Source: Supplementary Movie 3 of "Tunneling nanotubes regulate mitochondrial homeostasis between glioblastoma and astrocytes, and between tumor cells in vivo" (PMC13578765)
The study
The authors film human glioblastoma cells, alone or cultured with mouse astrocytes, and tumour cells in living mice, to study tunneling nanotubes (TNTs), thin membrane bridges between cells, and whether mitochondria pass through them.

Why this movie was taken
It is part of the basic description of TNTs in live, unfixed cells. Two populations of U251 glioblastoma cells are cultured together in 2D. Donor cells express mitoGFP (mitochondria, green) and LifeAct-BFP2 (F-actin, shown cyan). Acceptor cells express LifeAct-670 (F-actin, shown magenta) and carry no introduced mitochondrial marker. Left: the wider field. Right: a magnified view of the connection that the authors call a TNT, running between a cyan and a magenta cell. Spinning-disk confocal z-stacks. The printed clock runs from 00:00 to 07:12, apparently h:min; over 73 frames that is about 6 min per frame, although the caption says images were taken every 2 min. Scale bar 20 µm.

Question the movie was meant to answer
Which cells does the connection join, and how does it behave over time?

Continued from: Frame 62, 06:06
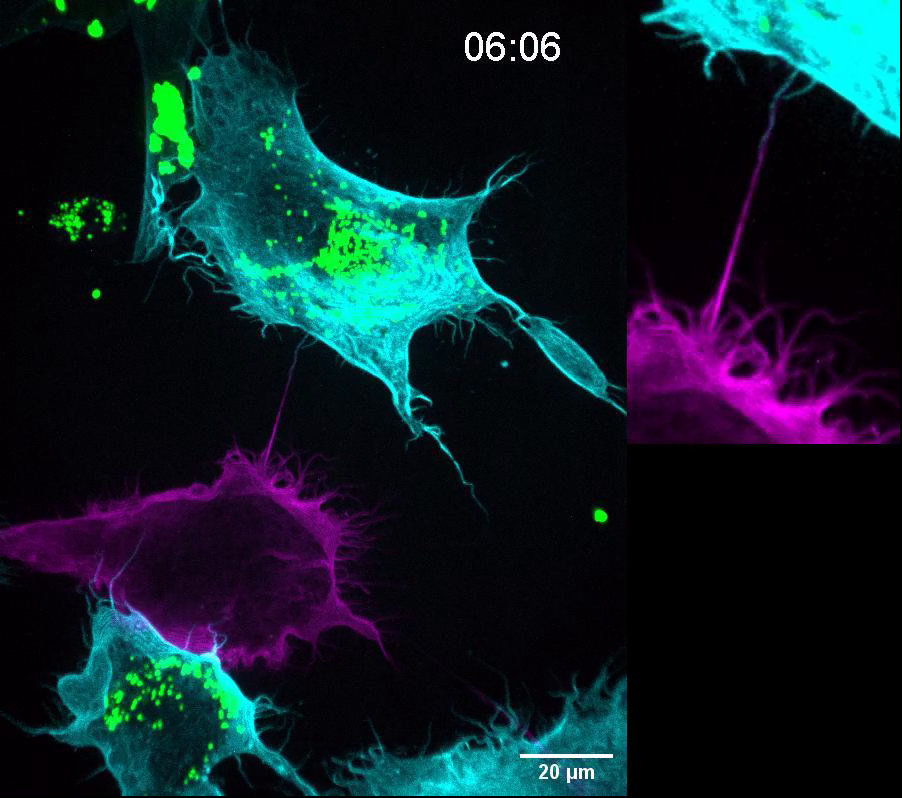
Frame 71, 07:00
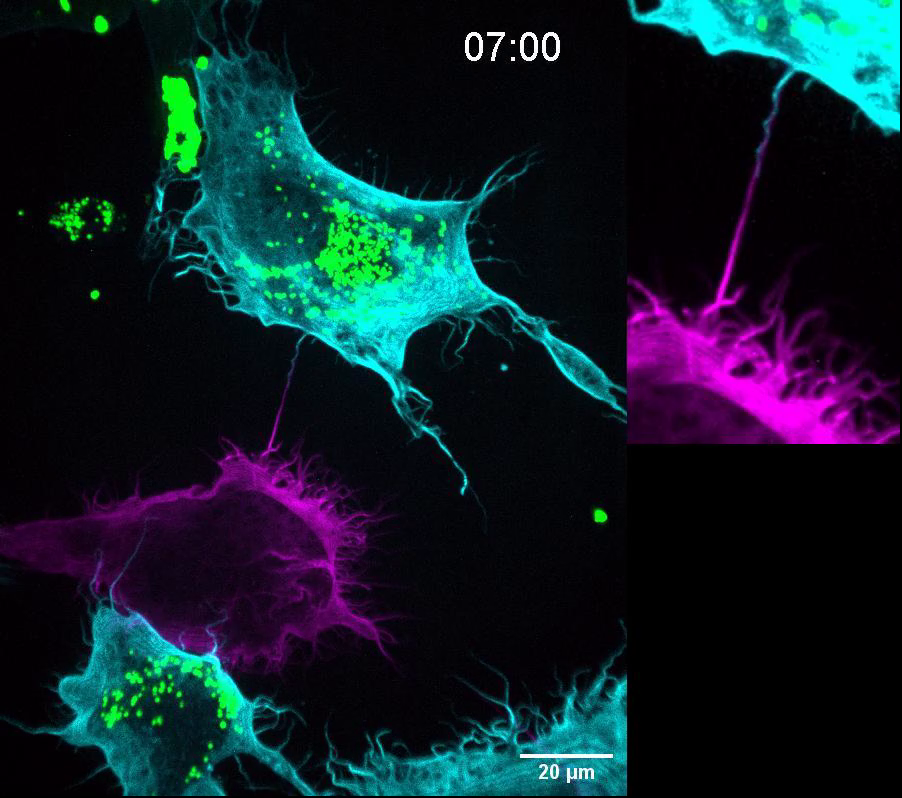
The bridge outlasts a wider withdrawal of the cells around it, and gains actin before its acceptor root is remodelled. Between 06:06 and 06:30 LifeAct-BFP2 in the donor-most 4 µm roughly doubles and then holds. LifeAct-670 in the acceptor's margin near the root rises by about 40% over the same time, while the acceptor-side shaft changes much less. New donor actin in the bridge and thickening or contraction of the acceptor cortex are likely; a focus change alone would not readily favour these places. The donor-side segment stays wavy, with mixed actin out to about 10–11 µm, without resolving whether the membranes have fused.

From about 06:36 the root's broad base gives way to a narrow foot, with a short LifeAct-670 branch beside it and a kink where it meets the cortex. The acceptor has probably pulled its margin back from the root, or filopodial actin has reorganised there; the link now spans roughly 26 µm.

The neighbouring donor's actin sheet collapses around its compact mitochondria, the lower donor's edge recedes into curling filopodia, and the acceptor's fringe grows denser. Retraction in several cells makes shared stress, perhaps from imaging, more plausible than a response to the bridge. Most of the second thread's remnant is lost. A GFP-positive clump passes beside the bridge at 06:36 and is gone by 06:42; no mitochondrion is evident inside it.

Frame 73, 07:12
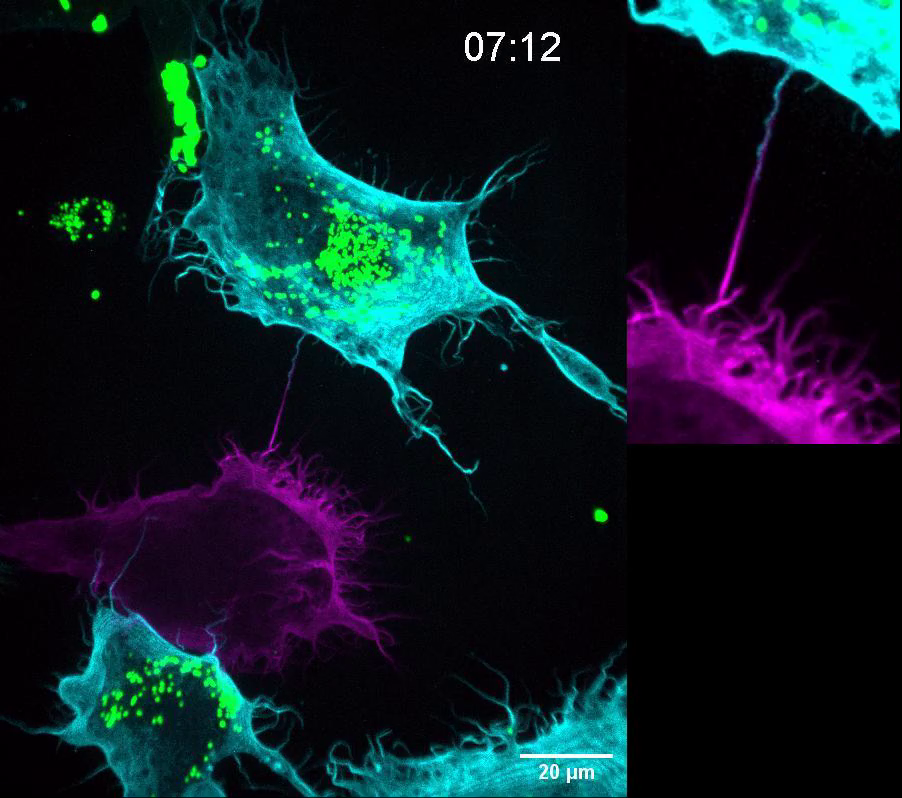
The bridge ends the movie intact. An acceptor and donor are linked at every recorded time over 7 h 12 min on the printed clock, although the apparent break after 01:42 leaves true elapsed time and continuity uncertain; formation and end fall outside the recording. Over these last 12 minutes its shape barely changes: it still spans about 26 µm, with a wavy mixed-actin segment on the donor side and a straight LifeAct-670 shaft. Donor actin still creeps forward, with LifeAct-BFP2 strengthening 8–10 µm from the donor and reaching about 12 µm, so the composite part is growing again. The acceptor's narrow, branched foot also persists, so the root has settled, at least briefly, into a new anchorage rather than failing. LifeAct-670 dims in the acceptor's body mainly in the last frame, and less in the shaft. Such a sudden step suggests illumination or focus more than gradual bleaching or actin loss from the bridge.

Around this stable link, the acceptor's filopodia keep bending, and the tip of the donor's thin lower strand hooks back, probably through continued retraction. A small GFP-positive particle appears beyond the acceptor's margin, well away from the bridge, as drifting debris would.

No mitochondrion was seen crossing, although a transit between frames, or during the break, could be missed. LifeAct alone leaves open whether the membranes fused.

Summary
Glioblastoma cells can be linked by a thin actin-supported membrane bridge. Here a bridge joins an acceptor to a donor in every frame from 00:00 to 07:12 while both cells remodel. It starts as acceptor actin (LifeAct-670), strongest towards the donor and ending there in a bulb about 3.5 µm across. It spans about 32 µm, then shortens to about 26 µm by 01:42 as the acceptor margin meets its root and donor cortex forms a short-lived cone around its tip. The recording then appears to break: all cells are rearranged at 01:48, the bulb is gone and acceptor actin near the donor has halved. From 02:06 donor actin (LifeAct-BFP2) extends along the shaft, covering about a third by 03:36, while acceptor actin becomes strongest at its own root. From about 03:54 the donor-side segment bends about 5 µm from the donor; the acceptor part stays straight. Donor actin fades until about 05:54, roughly doubles by 06:30 and reaches about 12 µm at the end. A second acceptor thread loses its root by 01:00. Late on, several cells retract and grow curling filopodia, yet the bridge persists on a narrowed root. No mitochondrion is seen crossing.

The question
Partly answered. The connection joins one LifeAct-670 acceptor to one LifeAct-BFP2 donor, as 00:00, 03:36 and 07:12 show clearly. Its behaviour is also clear within each stretch of recording: its ends slide, its length varies between about 26 and 32 µm, and it shifts from mainly acceptor actin (00:00, 01:42) to a composite (03:36, 07:12). The printed clock spans 7 h 12 min, and the caption also gives up to 7 h, though its two-minute interval does not fit 73 frames. The break at 01:42–01:48 means true elapsed time may be longer and that continuity across it is inferred. Formation and breakage were not recorded. Whether the membranes fuse, whether the bridge clears the substrate, and whether mitochondria can cross remain unanswered. Brief transits could be missed.

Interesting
First, a bridge begun mainly with acceptor actin gains donor actin from 02:06, loses some and gains it again. This could mean two overlapping protrusions, or actin entering a shared lumen. I am confident of the mixed actin, not of its cause. In neuronal cells nanotubes can be bundles of finer tubes, with open or closed ends (PMC6341166). Membrane dyes, photoactivated cytosolic protein and correlative electron microscopy would separate these.

Second, the acceptor's second thread loses its root by 01:00, while the bridge, which ends in a bulb at the donor and gains a donor actin cone from 01:12, lasts. A docked tip or donor actin might stabilise a bridge; this is a guess from one pair. Many threads could be tracked, with actin assembly blocked or adhesion molecules removed in donors only.

Third, the acceptor carries GFP-positive spots from the first frame, without clear BFP2, and later ones come and go without visible transit. One GFP-positive particle even moved about 7 µm beside the failing second thread, from 00:42 to 01:00, which could pass for transport. Uptake or attachment of donor debris is likely, though earlier bridge transfer, or exchange where a donor presses directly on the acceptor, cannot be excluded. Donor-conditioned medium, separated cultures, and lysosome and outer-mitochondrial-membrane markers would test this, since debris could inflate transfer counts.

